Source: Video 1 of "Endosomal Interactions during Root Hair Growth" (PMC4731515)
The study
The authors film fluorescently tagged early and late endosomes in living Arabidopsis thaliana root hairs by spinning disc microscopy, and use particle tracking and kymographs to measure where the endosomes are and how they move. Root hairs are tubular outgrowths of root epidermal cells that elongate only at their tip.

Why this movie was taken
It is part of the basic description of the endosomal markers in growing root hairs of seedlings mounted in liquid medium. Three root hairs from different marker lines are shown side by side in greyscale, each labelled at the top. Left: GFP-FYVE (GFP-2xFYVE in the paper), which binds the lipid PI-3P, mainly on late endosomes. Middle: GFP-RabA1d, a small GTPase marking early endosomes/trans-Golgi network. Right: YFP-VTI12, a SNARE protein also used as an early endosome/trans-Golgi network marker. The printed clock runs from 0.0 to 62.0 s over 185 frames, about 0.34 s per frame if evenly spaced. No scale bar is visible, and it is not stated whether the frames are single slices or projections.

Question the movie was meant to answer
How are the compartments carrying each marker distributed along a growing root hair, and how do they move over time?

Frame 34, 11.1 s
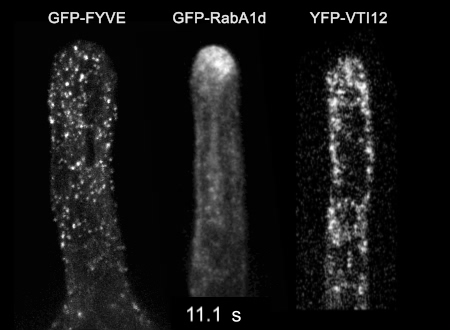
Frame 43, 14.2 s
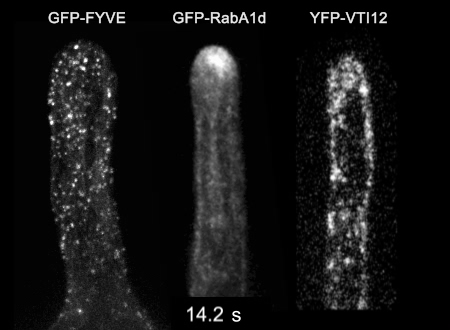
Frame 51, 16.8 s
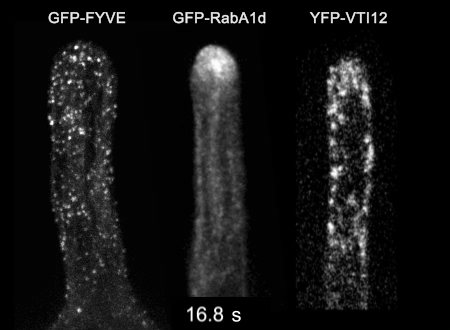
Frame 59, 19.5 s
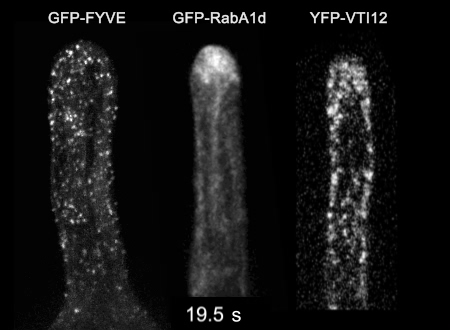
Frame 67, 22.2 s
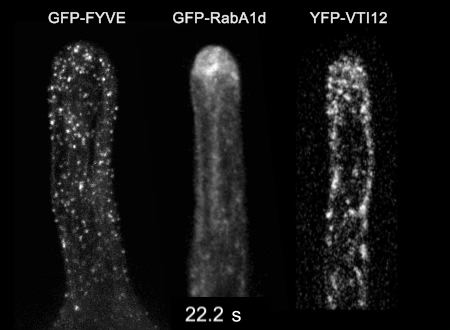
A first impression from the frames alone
Cytoplasmic cross-bands re-form at nearly the same level below the TGN cap. Seen: complete or partial transverse bands of VTI12 signal appear below the cap near 10.4-11.1 s, 17.5 s, 28.3-31.7 s, 45.8-47.5 s and 55-59 s. Their positions differ by only a small part of a hair width, while the bodies around them stream. The notes treat each band as an isolated transient strand and do not remark on the shared level. Inference: a fixed site, such as an actin anchor, a waist in the vacuole or the rear limit of the apical cytoplasm, may nucleate bridges there repeatedly. The darkest gap between cap and band (56-59 s) could be a separate vacuole lobe. Caveat: other cross-links form lower down, and noise plus selection by eye could exaggerate the coincidence.

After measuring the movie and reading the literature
Cross-bands gather behind a root hair's tip
In one root hair filmed for a minute, six bands of cytoplasm crossing the cell just behind the tip lay still at nearly the same distance from the tip, but a second crowded level lower down means the coincidence may be ordinary.

A growing root hair keeps vesicle-rich cytoplasm at its tip and a large vacuole behind. The first reader saw VTI12-labelled bands crossing the hair at nearly one level behind this cap and proposed a fixed site that rebuilds them.

The main test came out against a special level. Over the whole shank the zone holds 6 of 33 bands, while another 16-px window holds 9 (p = 0.79 by count; p = 0.16 by time occupied). Within the upper shank it holds 6 of 11, which is borderline by count (p = 0.055) and clearer by time occupied (p = 0.006, but 0.25 at the strictest threshold). I chose the window knowing the bands.

The bands themselves are real and last 2-9 s. Six lie at y 105-115, about 1.1-1.3 hair widths behind an apex that does not move. All 6 stand still, against 11 of 27 elsewhere (p = 0.011, same post hoc window). Of the reader's five epochs three are such bands; the 10 and 17.5 s bands instead travel apexward.

Two measurements limit any explanation. Band position does not follow the rear edge of the cap (rho -0.31 to -0.62, n = 8, not significant), so the bands are not simply that edge. And in four of five gaps the zone has no more signal than the vacuole, so this is not one permanent rim.

What fits best, at about 45%, is that strands carried up the centre by the reverse-fountain stream come to rest where the apical cytoplasm ends: bands just below the zone move apexward (all 3 at y 118-200, 5 of 7 at y 200-225) and those in it do not. After 43 s the cap edge retreats while the band stays, and the space between turns as dark as vacuole. That this is a vacuole lobe, and what stops the bands, is untested: no tonoplast, actin or depth was recorded. Chance strands (25%), an actin anchor (20%) and focus (10%) remain open.

In what I read, the paper does not report the bands; its Figure 1A mature hairs show a similar dark oval closed by cytoplasm without comment. The nearest paper opened describes actin loops with organelle turnaround just behind the clear zone. What is left as new is a stationary transverse band level in one hair, one marker, one minute. The other movies show late endosomes only and cannot replicate it.

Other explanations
1. Chance coincidence of ordinary transvacuolar strands. For: p = 0.79 (count) and 0.16 (time) over the shank; 9 bands in the best window elsewhere; p = 0.055 by count in the upper shank. Against: 6 of 6 stationary (p = 0.011, post hoc). About 25%.

2. A fixed actin anchor or loop that repeatedly rebuilds bridges. For: stationary bands, independence from the moving cap edge, returns after lapses; published subapical actin loops. Against: no actin channel; position wanders between 105 and 115 px; stationary bands also at y 225-252 (6 of 10), so nothing unique here. About 20%.

3. Cap edge or strands tilting and shifting through focus. For: single view, slices or projections not stated; could make bands appear and vanish. Against: late cap and band are separate with a dark gap, and apex and outline stay put. Needs a z-stack, not available. About 10%.

4. Noise or display artefact: rejected, bands last 2-9 s in most strips and survive time averaging.

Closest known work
Nearest, PMC3953408 (opened at passages): circular actin bundles in Arabidopsis root hairs are always present just behind the apical clear zone, and mitochondria turn round on them. Same: cell type, subapical place, turning of traffic. Different, and what is left as new: transverse VTI12-bearing bands standing still at one level for seconds, in one hair.

PMC3792037 (opened at passages): vacuoles approach the root hair tip within minutes of actin disruption. Same: vacuole replacing tip cytoplasm. Different: drug-induced, no cross-band.

PMC4411111 (opened at passages): transvacuolar strands are transient, mobile, actin-dependent, mainly along the growth axis in Hydrocharis root hairs. Same: kind of structure. Different: no recurrent transverse level.

PMC4180857 (opened at passages): RabA1d, which colocalises with VTI12, accumulates in the growing tip. No bands in the passages read.

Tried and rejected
- Drift, splice or duplicate frames as cause: not seen in VTI12.
- A level unique along the shank: rejected, 6 bands in zone against 9 in the best window, p = 0.79.
- Band equals the cap's rear edge throughout: not supported, rho -0.31 to -0.62, n = 8.
- One unbroken rim: rejected for four of five gaps; at 33-35 s signal persists.
- All bands re-form in place: rejected for the 10 and 17.5 s bands, which move apexward.
- Same stationary band in the FYVE and RabA1d kymographs: not seen by eye, not scored; weak negative.
- Other movies: late endosomes only.
- Literature searches: no direct report among the hits.
Tests needed but impossible here: actin and tonoplast markers, z-stacks, more VTI12 hairs.

